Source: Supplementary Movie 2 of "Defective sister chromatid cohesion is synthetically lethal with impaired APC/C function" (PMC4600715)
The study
The authors ask how human cells with weakened sister chromatid cohesion respond when the activity of the APC/C, a ubiquitin ligase that acts in mitosis, is reduced. In this experiment, RPE1 cells (human retinal pigment epithelial cells) expressing GFP-H2B were transfected with control siRNA or siRNA against ESCO2 (a cohesion factor), APC3 (an APC/C subunit), or both, and imaged every 3 min for 48 h, starting two days after transfection.

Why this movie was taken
It is one of the example cells from that time-lapse series. This file is the transmitted-light (DIC) view, in grey, single panel; no fluorescent marker is shown, so chromosomes are not labelled here. A separate movie gives an H2B-GFP example of the same category, probably the same cell. The siRNA for this cell is not stated; the matching figure example is ESCO2 siRNA, so this is unsure. The printed clock runs from 00:00 to 00:45, read as hours:minutes (16 frames, 3 min apart). No scale bar is visible.

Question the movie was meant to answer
How do the shape and appearance of the cell change over the filmed period, when, and what becomes of it?

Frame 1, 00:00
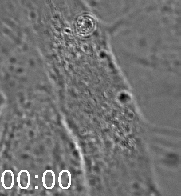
The RPE1 cell at the centre is still spread and attached, so it has not yet rounded for mitosis. It lies long and flat between its neighbours, with granular cytoplasm, probably rich in vesicles and other organelles, gathered toward both ends. The finer-textured middle is probably the nuclear region, but I cannot trace a clear envelope or nucleoli there. The cell could therefore be in interphase or already in prophase, and unlabelled chromosomes cannot settle which.

Normally, an RPE1 cell entering mitosis loosens its adhesions, stiffens its actomyosin cortex and rounds up, giving the spindle room. Cohesin, which ESCO2 helps stabilise by acetylation during replication, holds sister chromatids together against spindle pull. Unattached kinetochores keep the checkpoint on, restraining the APC/C. Once all are attached, the APC/C triggers degradation of securin and cyclin B, so sisters separate and the cell exits mitosis, divides and respreads.

The experiment asks what happens when weak cohesion meets reduced APC/C activity. Sisters that part too early could reactivate the checkpoint and prolong mitosis, and slower APC/C might make this worse. This cell's siRNA is unstated. In this view, rounding, its duration, furrowing and respreading, or death, will be the readouts.

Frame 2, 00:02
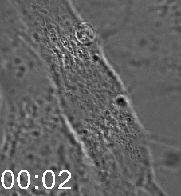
The cell is starting to draw its margins inward while still spread and attached, which fits the first loosening of adhesions before mitotic rounding. The free edge has moved in toward the cell body and the lower part of the opposite edge has also come in, so the cell is slightly narrower. Features beyond the free edge stay in place, so this is cell movement rather than stage drift. The large round body at that margin and the nearby dark granules are carried along with it.

Adhesion disassembly and actomyosin tension, rising as Cdk1 activity climbs, could produce such a retraction in minutes. Ordinary motility could too, but the companion H2B-GFP film of this same cell shows chromatin already gathered into coarse condensed clumps inside a smooth oval outline. The cell is therefore probably in late prophase, and the retraction probably belongs to mitotic entry. Condensation may have begun earlier, because both views were blurred at 00:00.

The finer-textured middle coincides with this nucleus, and the granules flanking it show organelles still excluded. Its crisper texture owes much to refocusing. Nothing here yet bears on cohesion or APC/C activity.

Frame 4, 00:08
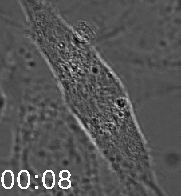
The cell is now clearly rounding up for mitosis: its sides draw in and it thickens into a spindle-shaped body, still drawn out at both ends. Little of this happens by 00:05. Most comes in the next three minutes, when the side facing the neighbour pulls inward near the upper end and both margins become sharp, nearly continuous edges, as expected of a taller cell. Coordinated retraction on both sides fits a cell committed to mitosis.

Underneath, Cdk1 is probably dismantling focal adhesions while RhoA-driven myosin tenses the cortex. Faint strands outside the retracting margin may be retraction fibres, which in other cells keep a rounding cell tethered.

The granule-poor middle is less distinct, with granules nearer the centre. In the companion H2B-GFP film the chromatin loses its smooth oval outline over the same three minutes and draws into an indented cluster of chromosomes covering about 70 percent of its former area. The nuclear envelope has therefore probably broken down between 00:05 and 00:08, opening prometaphase. The large round body now protrudes beyond the margin, so it is probably stuck to the surface rather than part of the cytoplasm.

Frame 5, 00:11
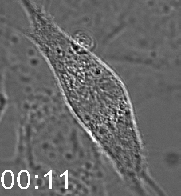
The cell keeps rounding, now mainly by pulling in its two ends. The upper end narrows as its free edge retracts, and the lower end shrinks toward a thin tail, while the middle stays broad, so the body becomes lemon-shaped. The margins brighten and gain a dark inner line, especially beside the neighbour, as a thickening cell with a steeper side would in DIC.

Cortical myosin tension is probably drawing cytoplasm toward the centre while the remaining adhesions hold the tips. The thin processes left at both ends are probably retraction tails. In other cells, retraction fibres guide spindle orientation (PMC4910015) and later respreading (PMC7614879).

Granules still form two clusters, with finer, faintly streaked cytoplasm between them. In the companion H2B-GFP film this middle zone holds separate condensed chromosomes grouped around a darker hollow, with no smooth nuclear outline. That is prometaphase, so a forming spindle and its chromosomes, rather than an intact nucleus, probably keep the organelles out. The chromosomes have not yet reached a plate, so the checkpoint should still be restraining the APC/C. The cell margin now runs unbroken past the large round body, supporting its position outside the cell.

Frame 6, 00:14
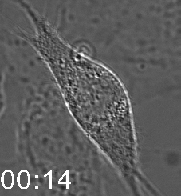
The cell continues rounding by emptying its two ends into a swelling middle. The upper arm narrows as its free edge pulls in, the lower end tapers sooner into its tail, and the free side now bulges in a tight curve, while the side facing the neighbour stays nearly straight. Cortical tension is probably driving cytoplasm inward, with the cell still anchored at both tips. Fine strands now fan out from the upper end and the lower tail looks split, as expected of retraction fibres left at persisting adhesions.

Granules now lie more nearly around a paler central zone, and its earlier streaks have given way to small, coarse bodies. The companion H2B-GFP film shows the chromosomes gathering in this zone into a thick band across the cell's long axis. Some of these bodies are therefore probably chromosomes, though organelles could look the same here. The band implies a spindle lying along the tethered axis, with chromosomes congressing under kinetochore pull that cohesion must resist. The large round body moved in with the retracting edge, which supports its attachment to the cell surface. The cell shows no furrow.

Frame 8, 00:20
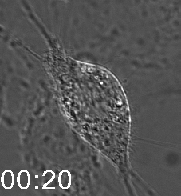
The cell is still rounding, now by pulling out of its upper arm so that the body becomes short and broad between thin tails. By 00:17 the arm has narrowed to a neck with two diverging processes. By 00:20 these are slender tethers, one beaded, and the shoulder has dropped toward the body. The side facing the neighbour, nearly straight before, now bows outward, as expected if cortical tension and internal pressure are rounding the cell while its tips hold.

Short hairs along the lower free side and a long strand reaching away from it are probably retraction fibres, so adhesion persists along that side as well as at the tips.

Coarser granules now line both sides of a finer-textured centre, where organelles are probably kept out of the spindle; focus has shifted too. In the companion H2B-GFP film the chromosomes tighten here into a straight plate across the cell's long axis, with none visibly left off it. The cell has thus reached metaphase about 12 to 15 minutes after probable envelope breakdown. Sister chromatids now bear bipolar spindle pull, and the intact plate shows cohesion holding so far. The cell shows no furrow.

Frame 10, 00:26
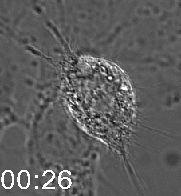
The cell completes much of its remaining rounding by drawing in both ends, turning into a compact oval. Little changes by 00:23; most of the retraction comes by 00:26, when the upper neck shortens into a broad shoulder and the lower end pulls up off its tail. The two upper tethers now appear to end in dark, thickened tips. The bead beyond one lies on that tether's former path, so its thread probably continues, too thin or out of focus to see; the other may truly have shortened.

More fine fibres now radiate from the free side and lower end, consistent with a margin retracting while small adhesions persist. Cortical tension is probably still winning over those anchors.

Granules ring a smoother patch in the cell's centre more completely, which suits a spindle region excluding organelles. The plate itself cannot be made out in this view, but the companion H2B-GFP film shows it straight and thin, with no chromosome scattered. This is metaphase held for several minutes, with cohesion intact and anaphase not yet begun. A second smooth patch near the upper end lies where the round body was last seen, and is probably that body now over or under the cell.

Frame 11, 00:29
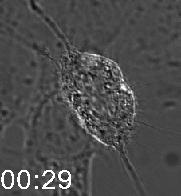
The cell has entered anaphase and begun to furrow: its smooth oval outline is now notched. The free side dips inward just beside the bright granule, and the side facing the neighbour forms a shallower step roughly opposite. In other cells, the anaphase spindle concentrates RhoA at the equator, driving actin and myosin to constrict there. Separating chromosomes cannot be made out here, but the companion H2B-GFP film shows two sets lying on either side of the line joining the notches, along the tethered axis. This supports an early cleavage furrow rather than local bulging.

The granules leave a finer, slightly streaked band between the notches, probably the spindle midzone. The plate splits into two compact groups within one interval, with trailing arms but no whole chromosome visibly left between.

The APC/C has therefore been active enough to release anaphase 18 to 24 minutes after probable envelope breakdown, somewhat under the roughly 29 minutes reported for RPE1 cells (PMC3149067), so there was no long checkpoint delay. Sisters stayed together until they separated at once, so cohesion held for this short metaphase. One upper tether again runs far outward, so that end remains anchored.

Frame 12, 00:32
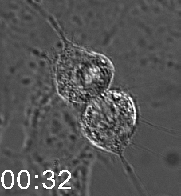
The cell is dividing: the furrow has now cut in deeply from both sides. In three minutes the waist has narrowed to roughly half, leaving two rounded daughters of similar size joined by a short neck. An actomyosin ring, positioned by the anaphase spindle, is probably constricting there. In the companion H2B-GFP film the two chromosome sets have moved nearly half as far apart again, as expected of spindle elongation in late anaphase.

Fine streaks run from the neck into the lower daughter, perhaps midzone microtubules. The upper daughter has a coarse, high-contrast patch at its centre. It lies mostly beside its chromosomes, toward the furrow, and the lower daughter has no such patch over its own set, so it is not simply segregated chromatin. It is perhaps the round body riding on this daughter, or clustered organelles.

Furrowing confirms mitotic exit, so APC/C activity has probably been enough to lower cyclin B without a long arrest. The two sets are compact with a clear space between them, so no chromatin bridge or lagging chromosome is evident, although small errors could be missed. Tethers persist at both outer ends, and abscission has not been seen.

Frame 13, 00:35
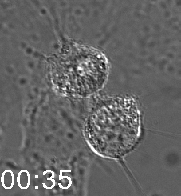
The furrow has closed almost completely, leaving two daughters of roughly equal size joined by a short, faint neck. The upper daughter has a nearly continuous margin across its cleavage face. The neck is now pale and indistinct, but a faint margin of the lower daughter still reaches it, so the bodies have probably not come apart. The chromosome sets in the companion H2B-GFP film are also no farther apart than before, so spindle elongation has ended. The contractile ring has probably compacted the midzone microtubules into an intercellular bridge, which in other cells persists long after furrowing. I cannot make out a midbody, and abscission is not shown.

The lower daughter bulges into a granular, rough-edged corner beside the furrow on its free side, while its outer margin stays sharp. Cortical blebbing or early respreading could do this. The upper daughter's outer margin has softened and its thick tether is now several fine strands, though focus may contribute.

The coarse patch in the upper daughter is smaller but still present, and its identity is open. In the H2B-GFP film both chromosome sets are still compact, with clear space between, fitting telophase before nuclei have visibly re-expanded.

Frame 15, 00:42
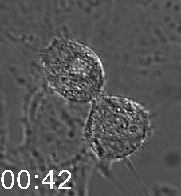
The two daughters are beginning to respread, leaving the rounded mitotic shape while still touching at a narrow waist. At 00:38 both are still round, and the lower daughter's rough corner is already merging into a fuller curve. Most of the change comes by 00:42: the upper daughter elongates toward its outer end, where the margin turns ragged, and the lower daughter broadens toward its free side, which carries a ruffled fringe and short fibres. A small foot-like protrusion also appears at its lower end beside the neighbour, and its bright, steep edge there fades, as expected of a flattening cell.

Falling Cdk1 activity probably lets the cortex soften and adhesions rebuild, with actin protrusion probably driving the outer margins outward.

Granular material fills the short waist, so the daughters probably remain connected; I see neither a midbody nor abscission. Nuclei cannot be made out here, but in the companion H2B-GFP film both chromosome sets swell and soften over this interval, the upper one sooner. Chromatin is therefore decondensing, probably within re-forming nuclear envelopes, at the same time as the cell shape relaxes. Each daughter holds a single mass, with no stray chromatin visible.

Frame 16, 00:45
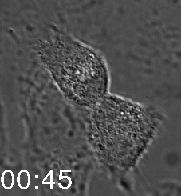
The daughters are now respreading quickly, and the lower one leads. Its steep edge beside the neighbour has faded into a thin margin, and its round outline has become angular, with a ruffled free side and corners drawn out along that side and toward the lower tether. The upper daughter pushes a fringed front outward along its old tethers but stays thick and sharply edged near the waist. Actin protrusion and new adhesions are probably pulling both flat, perhaps guided by retraction fibres, as in other cells (PMC7614879).

The waist has widened by at least half, and I cannot trace a boundary across it. Flattening daughters pressing together or overlapping would explain this; furrow regression is less likely but not excluded, since abscission was never seen. In the companion H2B-GFP film one rounded nucleus lies on each side of the waist, similar in size and total signal. Segregation was therefore grossly equal, though a single misplaced chromosome could escape notice.

The cell has gone from clear rounding to two respreading daughters in under 40 minutes, without long arrest or death. APC/C activity was therefore sufficient for timely anaphase, and cohesion lasted until then. This cell's siRNA remains unknown, so neither result can be assigned to a treatment.

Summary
An RPE1 cell entering mitosis loosens its adhesions and tenses its cortex, making room for the spindle. Once kinetochores attach, the APC/C normally triggers loss of securin and cyclin B, allowing sister separation, mitotic exit and cytokinesis. Here the cell was spread at 00:00, began retracting by 00:02 and was clearly rounding by 00:08. It became lemon-shaped by 00:11 and a compact oval by 00:26, held by tethers and retraction fibres. Paired notches at 00:29 became a deep furrow at 00:32, leaving two daughters of similar size, and ingression was nearly complete by 00:35. Respreading was evident at 00:42 and faster by 00:45, led by the lower daughter. Cortical myosin and a contractile ring probably drove rounding and furrowing, and actin protrusion the respreading. The chromosomes are invisible here, but the companion H2B-GFP film shows the same cell: condensed chromatin at 00:02, probable envelope breakdown by 00:08, a band at 00:14, a metaphase plate by 00:20, anaphase at 00:29 and decondensing nuclei from 00:38. Anaphase 18 to 24 minutes after envelope breakdown argues against a checkpoint delay. Abscission was never resolved.

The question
The movie answers this clearly for shape and only partly for final fate. The flat cell (00:00) rounds progressively (00:08 to 00:26), notches at 00:29, cleaves into two similar rounded daughters (00:32 to 00:35) and starts respreading (00:42 to 00:45). It neither arrests nor dies while filmed. With the companion film this is a normal anaphase: chromosomes stay on the plate, split into two sets at once and form two similar nuclei. By contrast, the study's example of chromosome scattering loses its plate, stays fully round from about 00:15 to 00:48, and then divides, leaving one lobed nucleus. The example that dies stays rounded for more than a day. The waist widens at 00:45 without a traceable boundary, probably because the flattening daughters touch or overlap, but furrow regression is not excluded. Cohesion and APC/C activity were sufficient in this cell. Without a stated siRNA, it cannot show whether any depletion changed the outcome.

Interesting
1. The cell divides along the axis marked by its end tethers, and the companion film shows the chromosome band already lying across that axis at 00:14, with little later rotation. Retraction fibres may have oriented the spindle, as cortical cues at their bases do in HeLa cells (PMC4910015), though the elongated cell shape could do the same. I am confident of the alignment, not the cause. Micropatterned adhesion or laser-cutting the tethers during rounding, with labelled tubulin, would separate these.

2. The cell was still losing its ends at 00:26, although its chromosomes had formed a plate by 00:20. Rounding therefore continues through metaphase and ends barely before anaphase, so a complete sphere is not needed for alignment here. The scattering and death examples became nearly spherical, perhaps simply because they had longer. I am confident of the overlap, less so of the reason. Three-dimensional imaging of cell height with H2B-GFP and a cyclin B reporter, in cells held for set times in metaphase, would test it.

3. The lower daughter flattens sooner, yet the upper daughter's chromatin swells first, so respreading and decondensation are not locked together. Persisting fibres or free space on its open side may favour the lower daughter's adhesion; a tilted chromosome set could exaggerate the nuclear difference. The shape difference is clear, the cause speculative. Paxillin and actin reporters in many sister pairs, on uniform and patterned substrates, would test it.

